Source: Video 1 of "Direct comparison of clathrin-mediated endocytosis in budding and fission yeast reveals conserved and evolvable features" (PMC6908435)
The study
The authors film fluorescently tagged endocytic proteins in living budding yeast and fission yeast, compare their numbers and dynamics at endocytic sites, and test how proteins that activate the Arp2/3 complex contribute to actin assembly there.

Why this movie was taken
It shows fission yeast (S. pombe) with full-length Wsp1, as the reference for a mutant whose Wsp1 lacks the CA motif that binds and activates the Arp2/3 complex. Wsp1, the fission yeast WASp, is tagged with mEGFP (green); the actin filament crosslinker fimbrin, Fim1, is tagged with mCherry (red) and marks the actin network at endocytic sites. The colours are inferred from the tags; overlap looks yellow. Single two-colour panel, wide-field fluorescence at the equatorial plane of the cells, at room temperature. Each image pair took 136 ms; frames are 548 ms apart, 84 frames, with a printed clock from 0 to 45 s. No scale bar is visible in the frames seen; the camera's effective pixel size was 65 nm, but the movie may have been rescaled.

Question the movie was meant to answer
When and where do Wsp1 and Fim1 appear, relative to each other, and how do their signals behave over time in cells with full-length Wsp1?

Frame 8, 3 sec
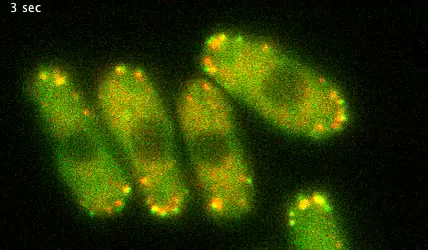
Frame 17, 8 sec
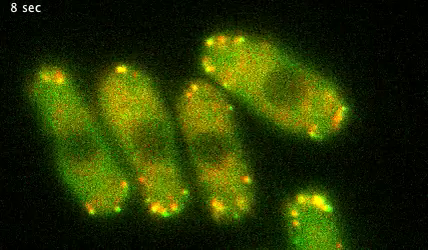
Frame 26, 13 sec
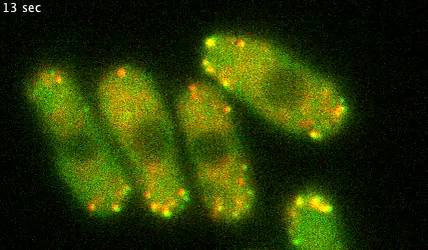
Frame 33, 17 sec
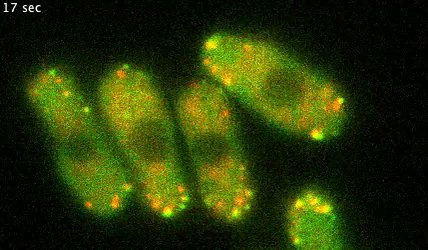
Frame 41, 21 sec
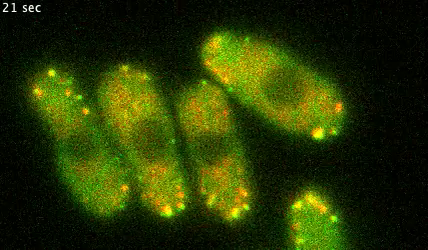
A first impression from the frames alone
Part of the Wsp1 leaves the edge and travels inward with the Fim1 network. Frames: at several flank patches the fading Wsp1 signal moves in the same direction as Fim1 instead of dimming in place. Notes report this at 16 of 18 followed sites. A constant channel offset cannot make one channel move over time. Established knowledge: type I myosin is another Arp2/3 activator. Inference: if it stays at the base while Wsp1 moves in, fission yeast sites could have two separate nucleation zones, one on the invaginating tip and one at the plasma membrane. Neither myosin nor membrane is labelled here.

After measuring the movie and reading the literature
Actin activator Wsp1 travels inward during yeast endocytosis
At most of the endocytic sites counted in this fission yeast movie, the actin activator Wsp1 moves inward with the actin network while fading, whereas in a companion movie myosin I stays at the surface; the source paper already measures and plots both.

When fission yeast pulls in a patch of membrane, two proteins that switch on the Arp2/3 complex gather at the surface: Wsp1 and the type I myosin Myo1. The first reader thought that fading Wsp1 leaves the cell edge with the actin network marked by Fim1, and asked whether a myosin left behind would make two zones.

The cause cannot be tested in these movies: no membrane or coat is labelled, Wsp1 and Myo1 are never in the same cell, and nucleation is not measured. What can be tested is the movement.

It is there. Of 55 complete Wsp1 patches paired with Fim1, 39 end more than one pixel inward; of 33 isolated ones, 24. The median is 2.4 pixels, with no sideways bias, and Fim1 moves 3.3. Sixteen patches do not pass, so the rate is below the 16 of 18 in the notes. On average Wsp1 stays put while it builds up, moves from about its peak and dims as it goes.

The chief danger is red light leaking into green. In a synthetic movie, strong compression fakes the result and mild compression does not, and the movie's own setting is unknown. I therefore removed red from every frame and tracked green again. With 0.20 removed, 29 of 50 sites still move in, against 11 of 76 in the Myo1 movie, where Fim1 travels as far; the median shrinks to 1.4 pixels. Leakage thus enlarges the shift. Two measurements speak for more leakage: green stays near 0.4 of red on late patches, and if all of that were leakage only 0.6 pixels would remain. The two myosin- and Wsp1-mutant movies also show small shifts.

"Part of the Wsp1" should read "the Wsp1 patch as it shrinks": the base signal falls to about a quarter by 6-9 s.

The two-zone idea is partly supported. Wsp1 goes in here, and Myo1 stays put in video 3. That each place nucleates actin is inferred.

None of this is new. The source paper, the nearest paper I opened, states that Wsp1 patches move about 200 nm in about 4 s while fading, that Myo1 is non-motile, and that two zones are specific to fission yeast yet not essential. It plots this in Figures 7, 7-S2, 7-S3, 8 and 9; the author response images add Fim1 controls. It credits the Wsp1 movement to Sirotkin 2010 and the two-zone model to Arasada and Pollard 2011, which I could not open. A possible Wsp1 remnant on late patches lies within the leakage uncertainty.

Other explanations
1. Red-to-green leakage (chroma compression or optics). For: a simulated static green spot beside a moving red one gives a false shift of 1.8-3.1 px at 8-10 s at crf 30, though <=0.15 px at crf 18-24; late green/red plateau in the main movie. Against: 29/50 against 11/76 sites after 0.20 correction; lower patch-free R-to-G slope in the main movie (0.149) than in video 3 (0.209), which shows no shift. About 6% as the main cause; likely a contributor to the size. The movie's own compression setting is unknown and no Fim1-only movie is available.
2. Neighbouring patches or cytoplasm. Against: 24/33 isolated sites pass; green 7 px to the side is only 1-6. About 1%.
3. Drift or fixed channel offset. Against: drift <0.6 px; normals point in all directions. <1%.
4. A minor fraction splitting from a static majority, as in budding yeast GFP-Las17 (an alternative form of the same movement). Against: the base does not keep the majority at 6-9 s. About 5% as the dominant mode; optical blur limits the fit.

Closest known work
Nearest paper opened: PMC6908435, the source. Same strains, same Wsp1 movement, same Myo1 contrast, same CA-motif test; left as new: nothing beyond my count on the published movie.
Sirotkin et al. 2010 (cited there as first reporting that spWsp1 moves off the base with actin) and Arasada and Pollard 2011 (cited as proposing two zones): not found by search and not opened; known here only through the source.
PMC7707826 (opened, matching passages): fewer Fim1 patches internalise in wsp1-CA-delta; says Wsp1 and Dip1 dissociate as the patch begins to internalise; Wsp1 position not tracked in the passages read.
PMC6977972 (opened, matching passages): single-molecule Wsp1 and Myo1 lifetimes and track distances in fission yeast; not patch-averaged inward motion.
PMC6086932 and PMC6684269 (search openings only): WASP-family template and type I myosin in budding yeast.

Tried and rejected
Treating the raw green shift as uncontaminated: rejected, since compression can create a false shift, and correction shrinks the real one. Using the late green/red ratio (0.38) as pure leakage: rejected as too high, because held-out Wsp1-poor spots give 0.20-0.27. A stationary majority with a minor mobile fraction: not supported by the two-component fit. The caption interval of videos 3 and 4 (222 ms) disagrees with their clocks (49 s over 137 frames, about 360 ms); I used the clock, and displacements do not depend on it.

